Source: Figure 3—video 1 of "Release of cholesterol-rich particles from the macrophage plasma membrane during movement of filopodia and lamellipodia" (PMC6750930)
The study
The authors study how particles about 30 nm across come to lie on the surface around cultured mouse macrophages, and what kind of cholesterol they hold. They film living cells, then image the same cells by scanning electron microscopy (SEM) and NanoSIMS.

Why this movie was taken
It is the live-cell part of one such experiment. Untreated RAW 264.7 cells (a mouse macrophage line) sit on an iridium- and poly-D-lysine-coated gridded glass-bottom dish in medium with 10% serum. The view is a single greyscale panel with no fluorescent marker; it appears to be transmitted light (20x objective). The cholesterol probe was added only after filming. One image was taken every 5 min for 24 h; this file shows the final 12 h. No clock or scale bar is visible in the first and last frames. White arrows, added by the authors, mark lamellipodia; the dashed white box marks the region later imaged by SEM. Black side bars are padding.

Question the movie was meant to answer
How do the cells and their edges behave over these hours, especially in the region later examined by SEM?

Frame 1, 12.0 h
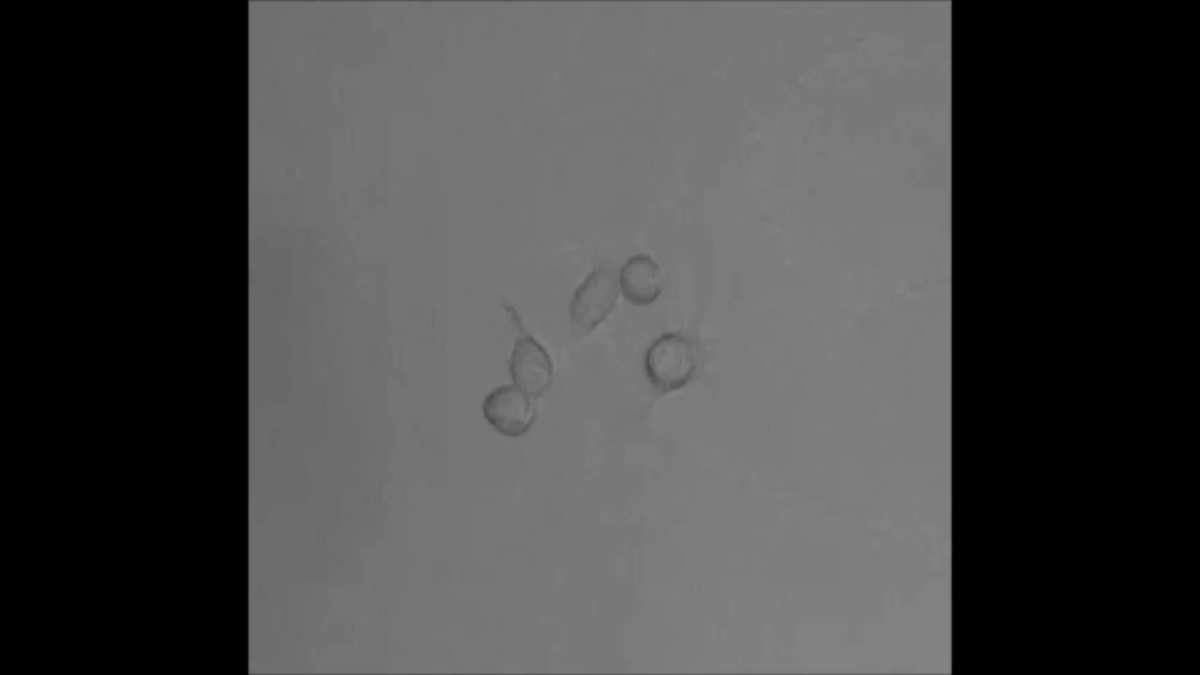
RAW 264.7 macrophages are adherent, motile phagocytes that hold onto the poly-D-lysine-coated glass through integrins and charge interactions. In macrophages generally, branched actin pushes out thin lamellipodia, adhesions anchor them, and myosin-driven contraction pulls the edge back, so the same patch of substrate can be covered and uncovered repeatedly. The study asks how roughly 30-nm particles come to lie around such cells. One possibility is that membrane is left behind as adherent edges withdraw; release from the cell body followed by settling is another. The particles lie far below the resolution of transmitted light, so this film can record only where cells and their edges have been, for later comparison with SEM.

Halfway through the day-long recording, five cells share a sparse field with ample free substrate, and they differ in how far they have spread. Three are compact and round with strongly refracting rims, which suggests thick, weakly spread bodies; rounding before or after division is possible, but one frame cannot show it. One of these still has faint, thin extensions reaching onto the glass. An oval, lower-contrast neighbour is probably flatter. Another cell tapers into a slender process, which could be a retracting tail or an exploratory protrusion; only its later movement will tell.

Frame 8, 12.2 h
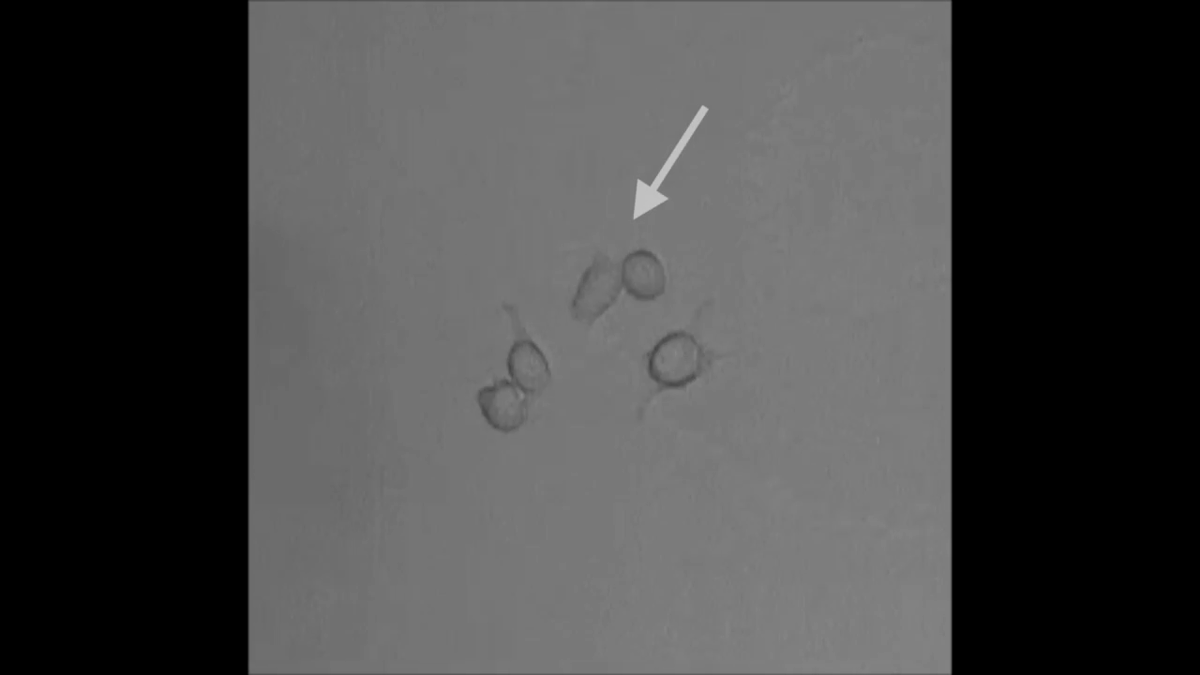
The macrophages stay in place but remodel their margins within minutes, the fast cycle expected of actin-driven protrusion working against myosin contraction. The lone round cell changes most. Its side facing away from the others briefly broadens into a flat, ragged sheet, then becomes compact again, leaving thin processes reaching outward on several sides. These could be retraction fibres, membrane tethers still adhered where a sheet withdrew, or newly extended filopodia-like processes; the order favours retraction on the side that had spread, but sampling every 5 min cannot settle it.

In the upper pair, the oval cell builds an irregular, faint fringe at the end beside its round partner, probably a ruffling lamellipodium. The authors' arrow points at this margin, where the outermost part of the sheet is at the limit of contrast. The tapered cell rounds up slightly while its process tip stays put, suggesting that the tip is anchored, and the cell touching it becomes angular on its outer side.

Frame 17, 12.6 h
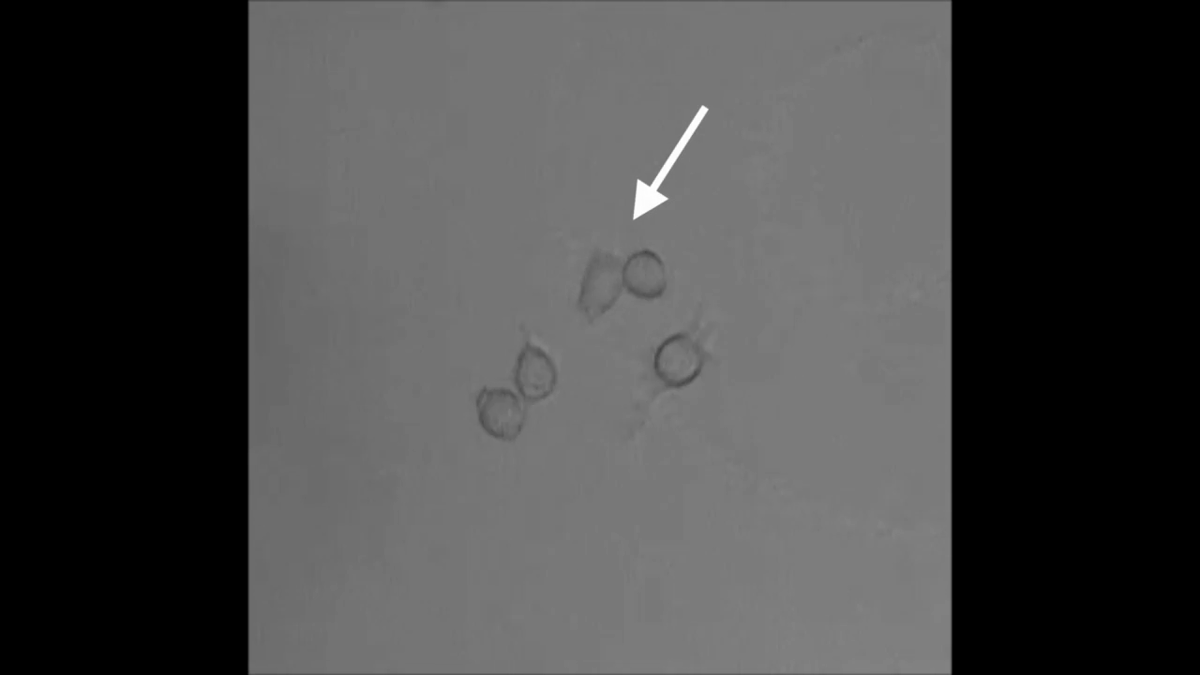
The macrophages are now pulling back their thin extensions faster than they move their bodies. The tapered cell loses most of its long process within about one 5-min sampling step, leaving a short stub while its body rounds and shifts slightly the other way. The tip's anchorage was therefore temporary, and the behaviour fits a tail whose adhesions gave way under myosin tension, though a failed exploratory protrusion would withdraw similarly.

The lone round cell's outward process briefly becomes thicker and more distinct, with a small knob at its end, then shortens to a ragged fringe. Recoiling membrane gathering at the tip could explain the knob, but so could a change in focus. Its opposite, fainter process still reaches across the glass, so attachment is not released everywhere at once.

In the upper pair, the oval cell broadens at the ragged end beside its partner, under the authors' arrow, probably by lamellipodial spreading, while the partner stays round. Any thinner sheet beyond this ragged margin is not resolved.

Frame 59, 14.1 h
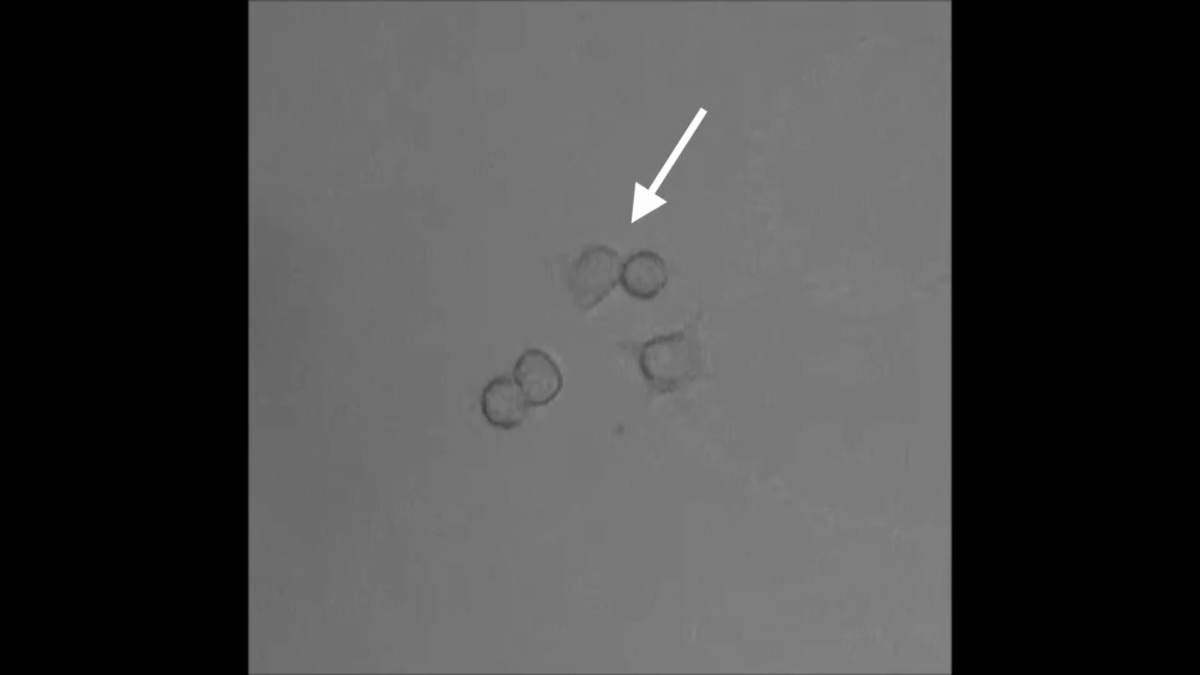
The lone macrophage goes through a fuller cycle of spreading and withdrawal. It first flattens and loses its sharp rim, then draws out a tail that thins over about half an hour and ends in a small knob. By 14.1 h the tail is no longer visible and a small dark body lies on the glass within about a quarter of a cell diameter of where its tip had been. The tip's adhesions may have outlasted a tail that tore under myosin tension, or a tether too thin to resolve may still hold the tip; drifting debris is a third possibility. The body is far larger than a 30-nm particle, so it does not show where those come from. Meanwhile the cell becomes angular, with a new extension on another side.

The tapered cell absorbs its remaining stub, rounds up, and presses more closely against its neighbour. In the upper pair, the oval cell spreads a faint fringe, probably a lamellipodium, away from its still-round partner.

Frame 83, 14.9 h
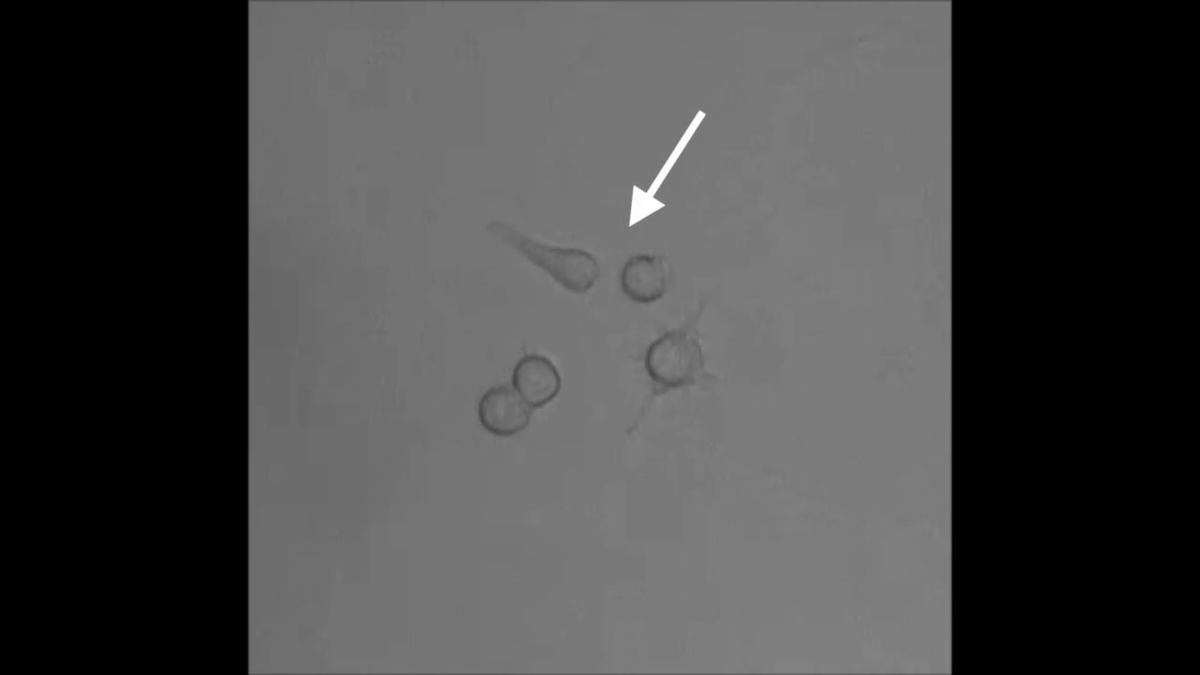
The oval macrophage breaks its symmetry. It first loses its broad, fan-like sheet on one side, then concentrates its extension into a single long process that advances for about half an hour, away from its partner. Its partner-facing edge withdraws in the same direction by about half a round-cell diameter and a gap opens between the two cells, so some of the body has been drawn toward the process, unlike a tail left behind. Whether the cell will follow it further is not yet clear. Actin growth at the far end and myosin contraction at the rear and flanks probably drive this. The round partner stays put.

The lone macrophage is rounder by 14.9 h, with thin fibres radiating to the glass. Two of these reappear along the same paths, one ending close to where the small dark body lay, which favours a tether too thin or out of focus to see at 14.1 h, although regrowth to that spot is possible. Such fibres would keep the rounded cell anchored over ground it once covered.

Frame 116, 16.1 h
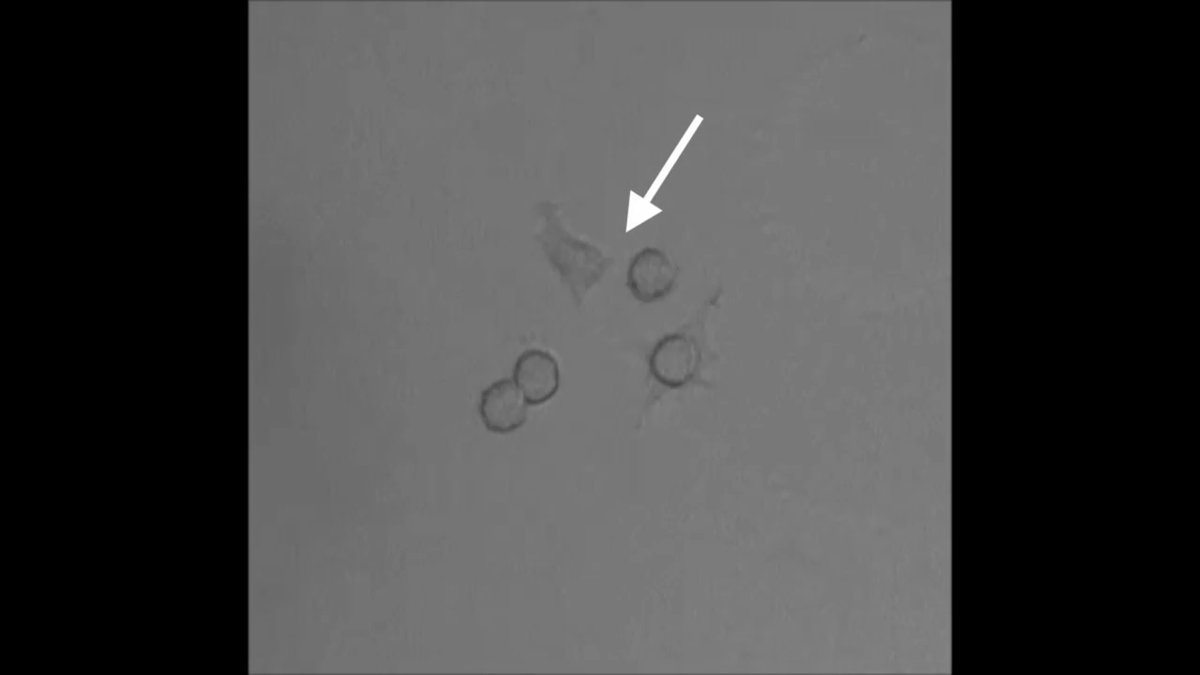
The oval macrophage stalls and then re-polarises. It draws in most of its long process by about 15.3 h while its body gains no further ground and slips slightly back toward its partner, so this was probably an exploratory protrusion whose adhesions did not hold. The cell then flattens. By 16.1 h it is a low-contrast, angular sheet with a new arm in a different direction and a corner reaching toward its still-round partner, which suggests that actin-driven spreading has outpaced contraction.

The lone macrophage does the reverse. It spreads into a broad, angular cell by 15.7 h, then rounds up within about 10 min, leaving fibres and faint webbing on ground it had just covered. One fibre, already extended before rounding, survives as an apparently isolated tip and then looks connected again, which supports a persistent tether that is intermittently invisible. Myosin contraction probably drives the rounding; entry into mitosis is possible, but no division is visible. The touching pair stays compact.

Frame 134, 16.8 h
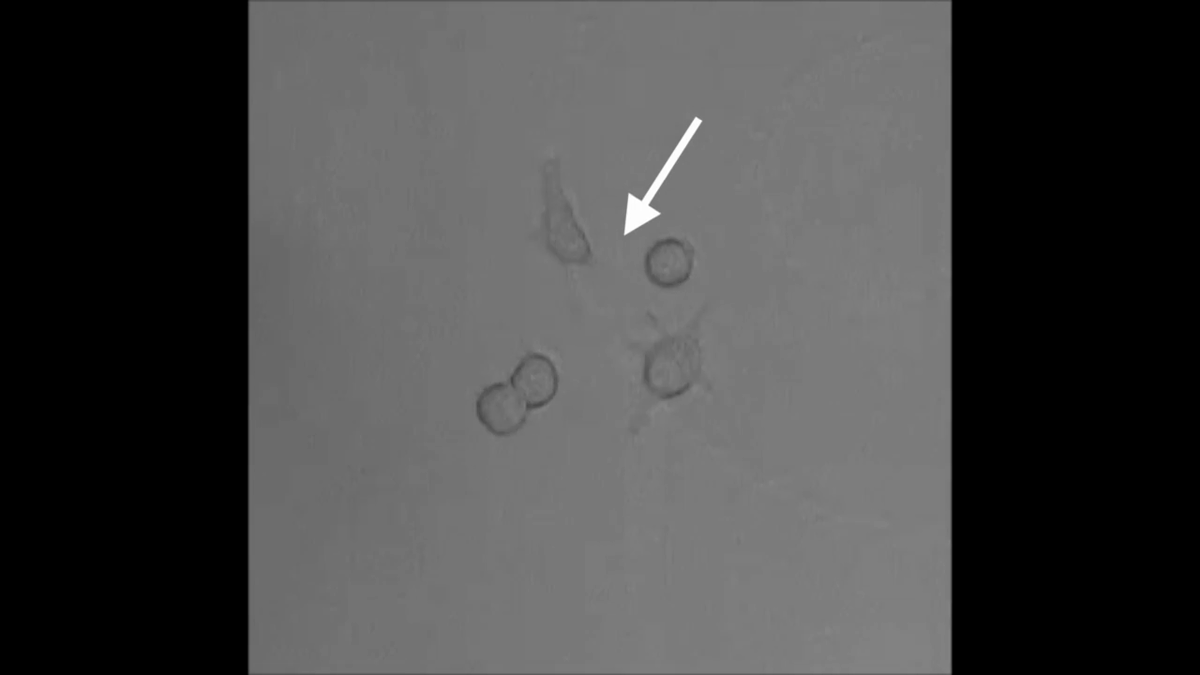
The oval macrophage turns protrusion into real movement. The arm seen at 16.1 h briefly swells into a lobe, then lengthens, while the cell draws in the corner facing its partner and narrows. Its rear trails a thin tail from about 16.3 to 16.5 h. That tail then fades, and by 16.8 h the rear has advanced by most of a round-cell diameter and the body centre by rather more than half. Front adhesions probably held long enough for myosin to pull in the rear; the tail either detached or thinned below visible contrast, so membrane left behind is possible but not shown.

The round partner shifts the opposite way with no obvious lamellipodium, so weak anchorage or unresolved thin protrusions could explain its movement.

The lone macrophage loses its sharp rim from about 16.4 h and re-spreads as one cell with short processes on several sides. This makes mitosis an unlikely cause of its earlier rounding and favours a reversible contraction. The touching pair remains compact.

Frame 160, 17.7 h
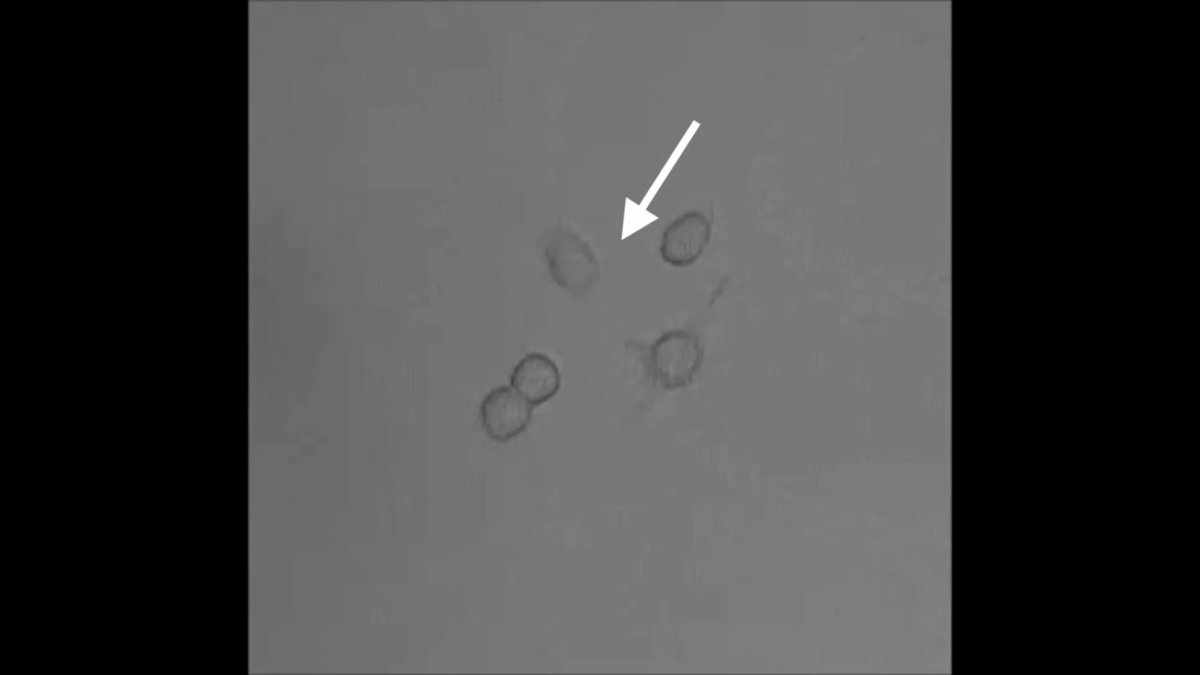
The lone macrophage gathers its spreading into one direction, then contracts away from it. By 17.1 h it tapers into a long process with a small knob at the tip. By 17.4 h its body has rounded sharply, probably through myosin contraction, while thin fibres stay stretched across the glass. At 17.7 h the process's outer part stands out as an isolated streak, still in place while the body has begun to roughen and spread a faint web on the opposite side. The tip's adhesion therefore outlasted the cell's withdrawal. A torn fragment and a tether with an unresolved stalk remain equally possible, given the earlier reconnection.

The oval macrophage withdraws its arm by 17.2 h, and by 17.7 h its body has slid back by a little more than half a round-cell diameter, flattening. Almost all of its earlier advance is thus undone, so the new front did not keep a lasting hold on the glass. Its partner lengthens and moves farther away, roughly along its long axis, now with a faint hair-like process at its far end, so it is polarising rather than only drifting.

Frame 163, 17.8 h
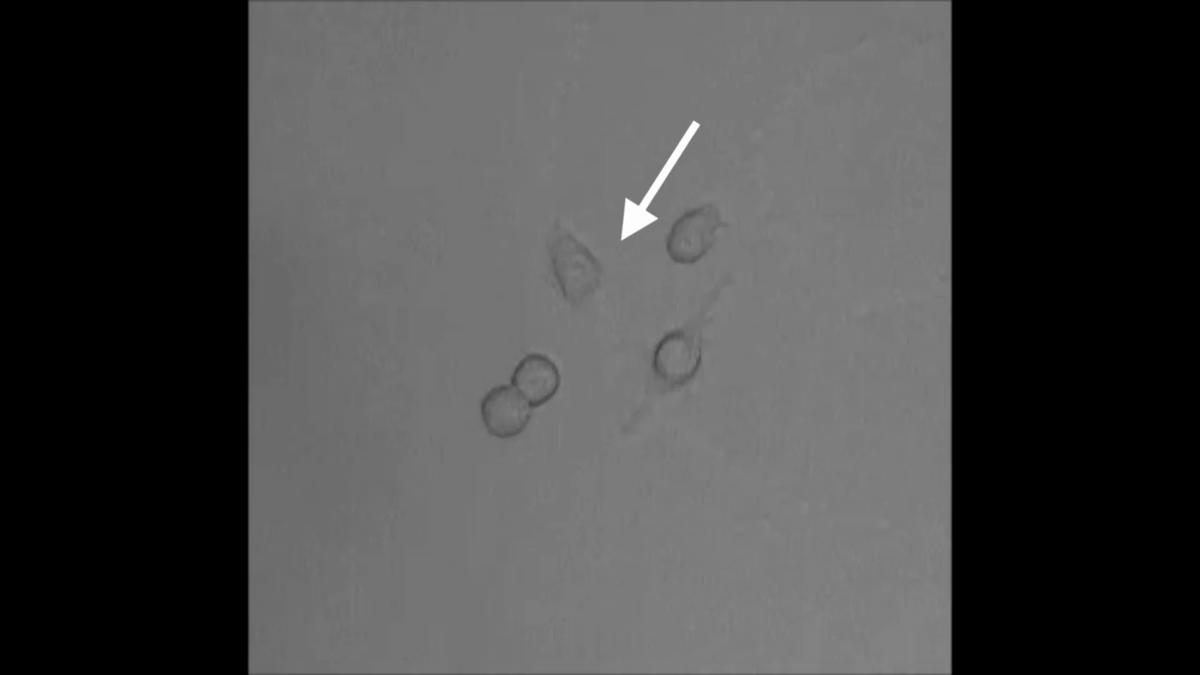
The lone macrophage is strung between two opposite anchor points. Its outer streak, which looked isolated at 17.7 h, is joined to the body again by a faint stalk, with its tip in essentially the same place. This favours a persistent tether over a torn fragment, although rapid regrowth along the same track or a small focus shift could contribute. On the other side, the cell loses most of the web it had begun to spread and keeps a thin process ending in a faint tip, while its body regains a smooth, sharp rim. Contraction has probably regained the upper hand over spreading.

The round partner now builds an uneven, ruffled end with a short spike on the side facing away from the oval cell, and edges that way. This supports active polarisation, probably actin-driven. The oval macrophage becomes wedge-shaped with clearer internal detail, suggesting a flat, tensioned cell. The touching pair stays compact.

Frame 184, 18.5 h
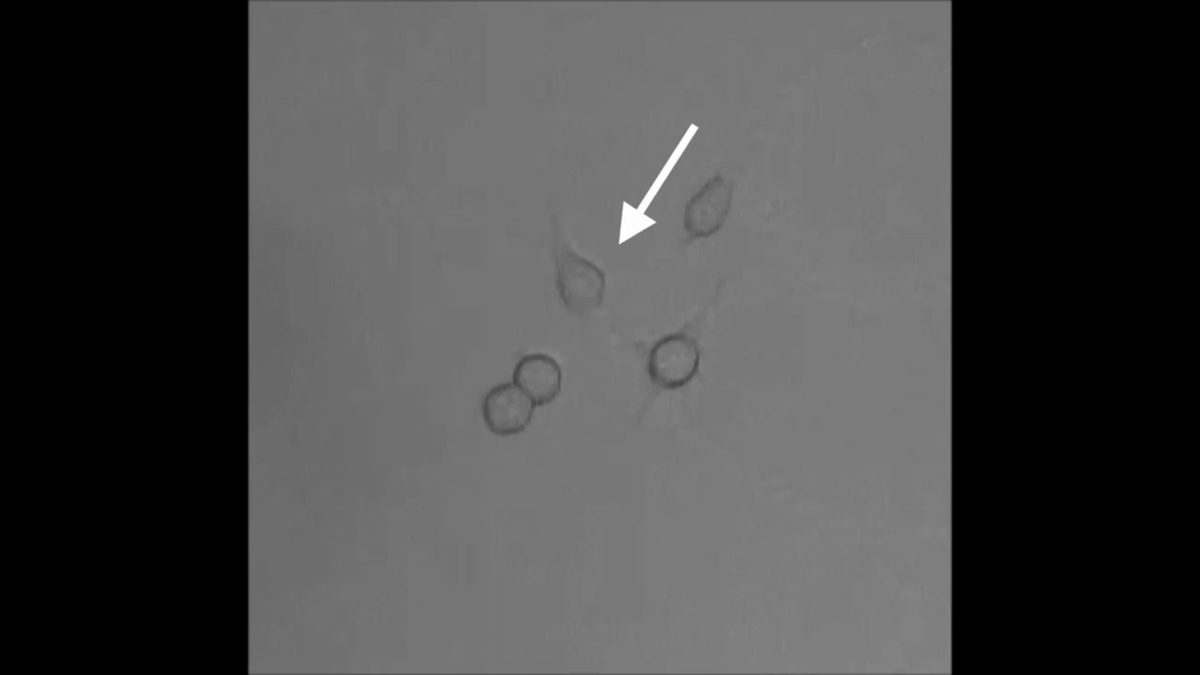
The round partner has become a migrating cell. Between 17.8 and 18.5 h its body advances by more than half a diameter away from the oval macrophage. Its ruffled front is withdrawn around 18.0–18.1 h and rebuilt by 18.3 h; the cell then narrows, with a short tail at its rear. Actin-driven protrusion in front and myosin pulling in a lagging rear would fit, and unlike the oval cell's earlier advance, this one has not reversed so far.

The lone macrophage loses its long process toward the touching pair and by 18.0 h puts out ragged webs there instead, then withdraws most of them. By 18.5 h it is round, with thin fibres on several sides. Its opposite process nearly vanishes at 18.1 h and reappears, knob included, at almost the same spot, again favouring a persistent tether, although focus may affect its visibility.

The oval macrophage loses its ragged fringe, becomes more compact and shifts slightly toward the lone cell, a thin process stretched behind it, probably a retraction fibre. The touching pair stays compact.

